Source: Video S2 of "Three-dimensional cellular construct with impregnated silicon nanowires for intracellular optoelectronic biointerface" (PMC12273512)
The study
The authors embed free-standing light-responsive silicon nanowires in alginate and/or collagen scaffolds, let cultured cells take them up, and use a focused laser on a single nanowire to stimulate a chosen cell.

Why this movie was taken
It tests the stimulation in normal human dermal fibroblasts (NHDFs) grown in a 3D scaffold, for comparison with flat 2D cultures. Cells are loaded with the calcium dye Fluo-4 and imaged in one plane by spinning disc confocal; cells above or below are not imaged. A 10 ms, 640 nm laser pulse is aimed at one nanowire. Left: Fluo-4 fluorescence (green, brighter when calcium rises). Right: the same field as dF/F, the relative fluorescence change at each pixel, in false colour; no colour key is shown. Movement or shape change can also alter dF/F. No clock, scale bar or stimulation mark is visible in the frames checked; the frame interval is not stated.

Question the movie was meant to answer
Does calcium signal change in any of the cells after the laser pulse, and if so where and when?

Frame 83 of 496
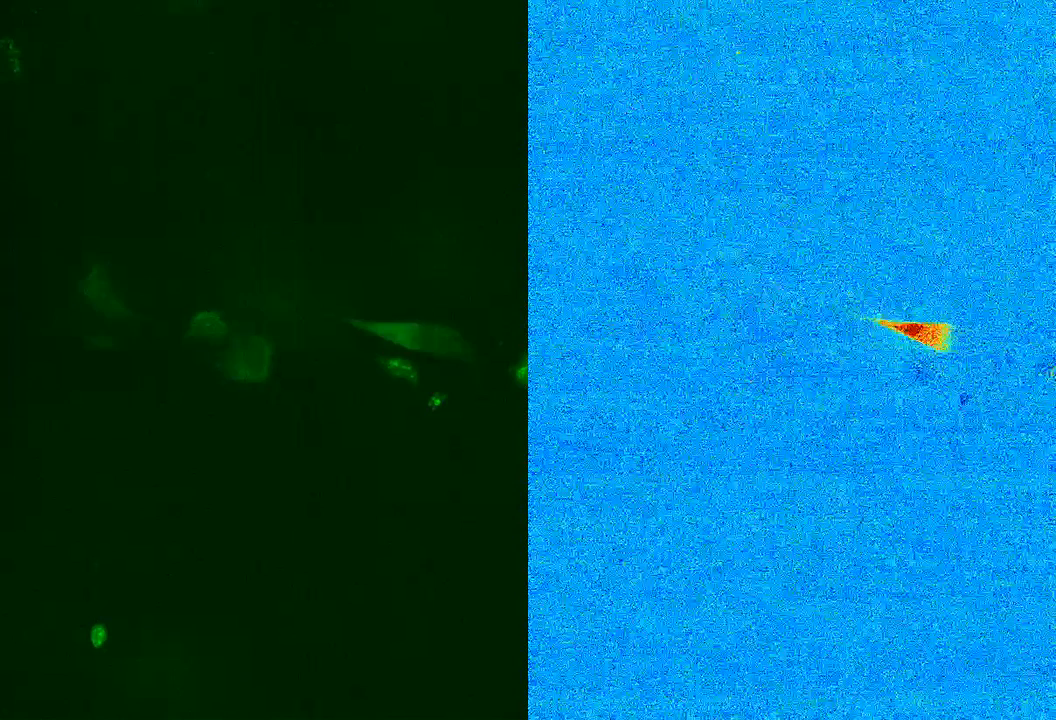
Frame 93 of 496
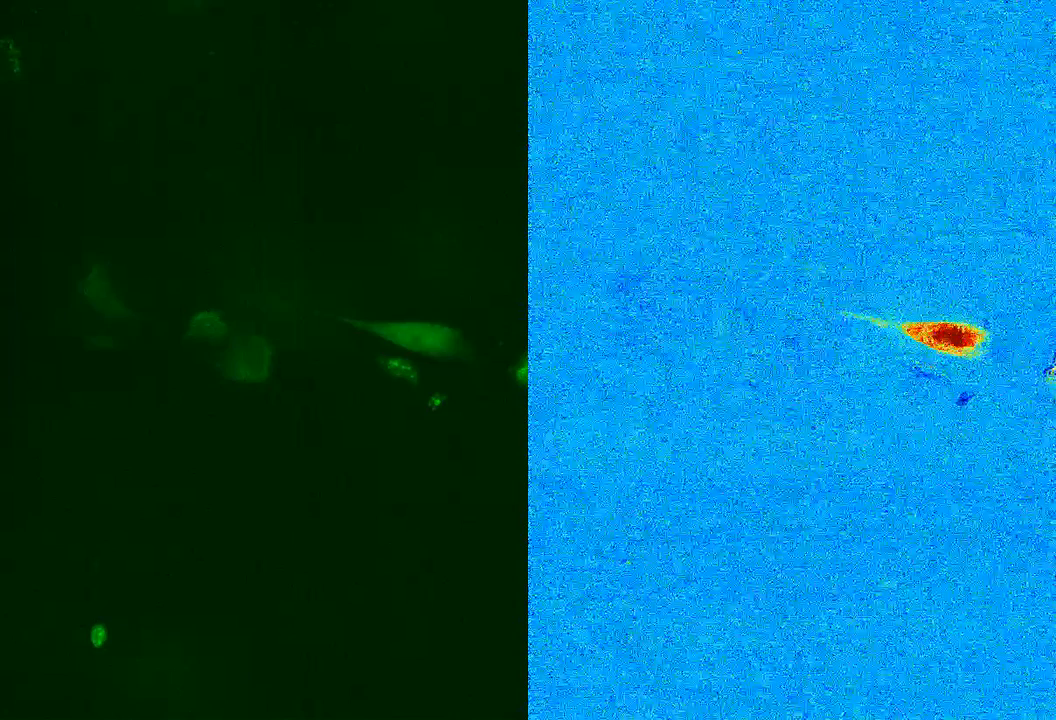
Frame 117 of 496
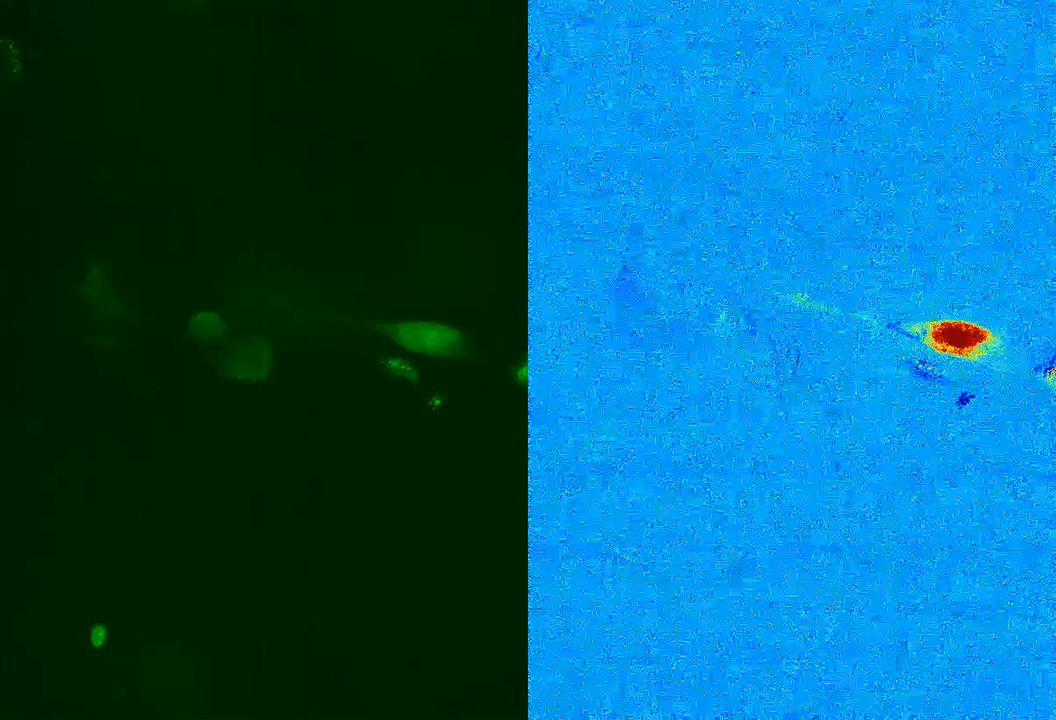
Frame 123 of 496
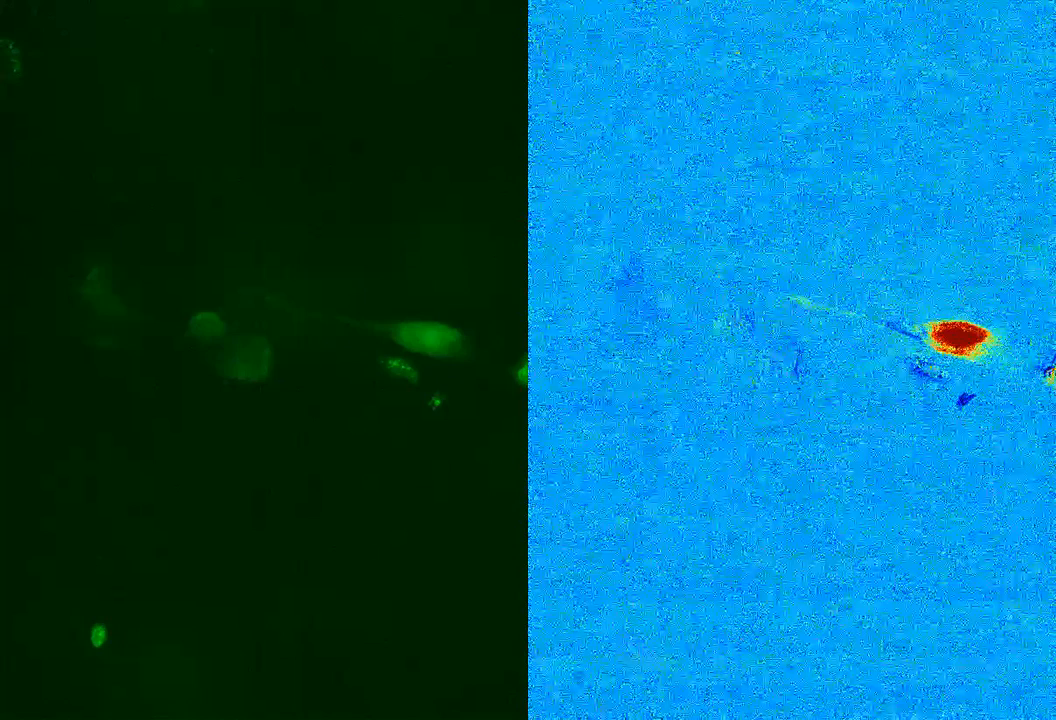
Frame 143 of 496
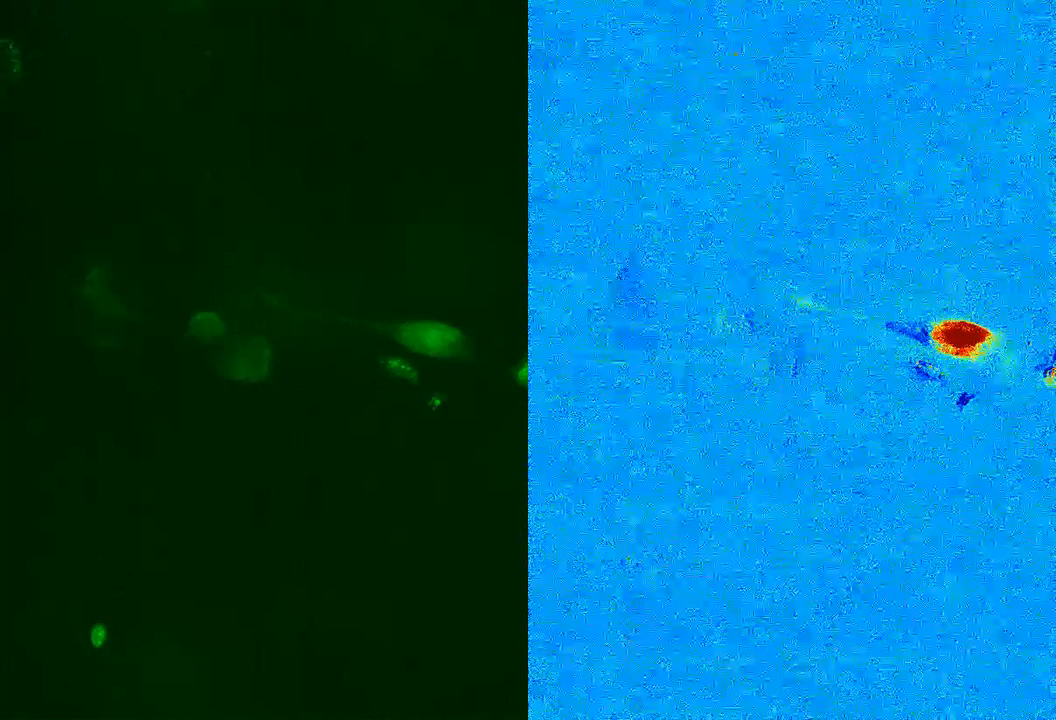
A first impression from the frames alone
The spindle retracts only on the side where its calcium rise began, and never re-extends. Seen: dF/F is high in the taper at frames 83-93. A thin below-baseline streak then appears at the base of the process by about frame 114 and widens into a sharp wedge reaching the body by about 156-170, while the body is still near peak. The wedge persists to the end. Fluo-4 shows the cell becoming shorter and rounder. Known from other work: calcium can activate RhoA/ROCK and myosin. Inference: the calcium entry site, or local damage there, sets which end lets go. A retraction polarised to the origin, outlasting calcium recovery, would mean the stimulus changes cell shape as well as producing a calcium transient.

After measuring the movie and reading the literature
Laser-hit fibroblast loses its stimulated tapered end
In one fibroblast in a 3D scaffold, a light pulse on a nanowire in its tapered end set off a calcium rise, and over the next few seconds that end vanished from the imaged plane and did not return during the remaining 14 seconds or so; whether it was pulled in, let go, injured or left the focal plane is not known.

First, the limits. This is one cell in one movie, and the tests that would name a cause (volume marker, z-stack, wires in other arms, laser-only or myosin-inhibitor controls) cannot be run on these files. The loss of the taper is seen; its mechanism is not.

At frame 83 calcium jumps in the tapered end of the spindle fibroblast and sweeps through the body in about half a second. Between frames 114 and 150 the taper falls below its own resting brightness while the body still glows at about three times baseline. By frame 350, when the body is back at baseline and thresholds can be compared fairly, the left edge lies 11-16 um nearer the nucleus and the right edge has barely moved; aspect ratio is 1.9 instead of 3.5. The taper stays dark to the end, about 14 s after the pulse. Both panels agree.

Three parts of the first reader's sentence need narrowing. The far thin process does not withdraw; it stays and briefly brightens. The blunt end fades too, late in the movie. And the loss takes about 2.5 to 6 s to complete at a fixed threshold.

Fig. 5C places the targeted nanowire in this very taper, so origin and loss coincide. But the taper is also the narrowest end, so n = 1 cannot show that one sets the other. The only other measured 3D stimulation, a myofibroblast hit mid-body, keeps both ends despite lasting calcium.

Mechanism is open. Release or injury with recoil is my leading reading at 40%: the loss is fast for ordinary retraction, one neighbouring cell shifts 0.46 um away, and the cell ends 17-23% dimmer. Against it, the thread to the process persists for about two seconds, body calcium recovers, and the lower neighbour moves inward. Only 2 of 7 tracked objects clearly move away, and of these the debris moves no more than objects drift in a movie without retraction. Active contraction (28%) and escape from the focal plane (20%) remain serious rivals; the plane rival is helped by the dimming debris and by a body that does not brighten as the taper goes.

The paper reports no shape change, and its arrival maps record only rises. Laser-evoked calcium followed by contraction of the target cell is published. What is left is a small new case: a nanowire pulse in a 3D scaffold, with loss first confined to the stimulated arm. Its use is as a caution that a pulse counted as a successful stimulation can be followed by lasting shape change.

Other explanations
1. Calcium-triggered actomyosin contraction pulling in the weak taper, with or without detachment; about 28%. For: calcium precedes shape change; the seconds-long time course; lower neighbour moves inward; laser-hit osteoblast-like cells contract after calcium (PMC2324012). Against: c2 moves outward; in mmc5 high lasting calcium gives no retraction (1 of 1, other cell type).
2. The taper moves out of the focal plane; about 20%. For: single plane, no volume marker; the body compartment barely gains (39.7k to 41.2k) as the taper falls (10.4k to 4.9k); debris and blunt end also dim, as a local tilt or z shift would give. Against: body rim stays sharp; c2, c3 and dot keep their brightness.
3. Dye or calcium lost from a taper that stays in place; about 10%. For: distal process stays; total signal drops. Against: body outline rounds; perinuclear bright band shifts 6-8 px.
4. Codec, display or bleaching artefact; about 2%. Two panels agree; far dot steady. Codec limits fine timing and sub-pixel motion.
The claim that the calcium site SETS which end lets go is untested: here the stimulated end is also the narrowest end.

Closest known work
Nearest: PMC2324012 (opened, passages). A focused fs laser on fluo-3 loaded osteoblast-like cells gives a calcium rise, then contraction of the target in nearly all cases (n = 11), displacing neighbours. Same: laser, calcium, target-cell shortening, neighbours displaced. Differs: 2D monolayer, no nanowire, contraction as calcium returns to rest (images at 20 and 140 s), not one-sided in the passages read. Left as new: a nanowire pulse, a 3D scaffold, and loss confined at first to the stimulated arm while calcium is still high, in one cell.
PMC4559901 (opened, passages): laser-cut stress fibres retract viscoelastically, followed every 2 s for 80 s. Same: recoil after local laser damage. Differs: one fibre cut deliberately, no calcium, no whole-end loss.
PMC7895973 (opened, passages): laser membrane wound, local calcium entry and repair; no retraction in the passages read.
PMC6863396 (search abstract only): RhoA-driven rear retraction in 3D matrix; no laser.
PMC12273512 (source, opened): not reported. Two searches for nanowire stimulation with retraction found only the source as relevant.

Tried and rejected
Stage drift: rejected (far dot steady). Bleaching as cause: rejected for the taper (c2, c3 lose 0-5%). Codec steps: limit timing, do not create the loss. 'Recoil complete in 1-2 s': my earlier wording, withdrawn because a fixed threshold gives 2.5-6 s. 'Surroundings mostly move away': withdrawn; only 2 of 7 objects do so clearly and 1 moves inward. First registration gave the correction shift, opposite in sign to true motion; fixed with an imposed-shift control. Signal conservation to separate retraction from dye loss: inconclusive. 'Thin process retracts': not seen. Process displacement fit (R2 about 0.65): unusable.

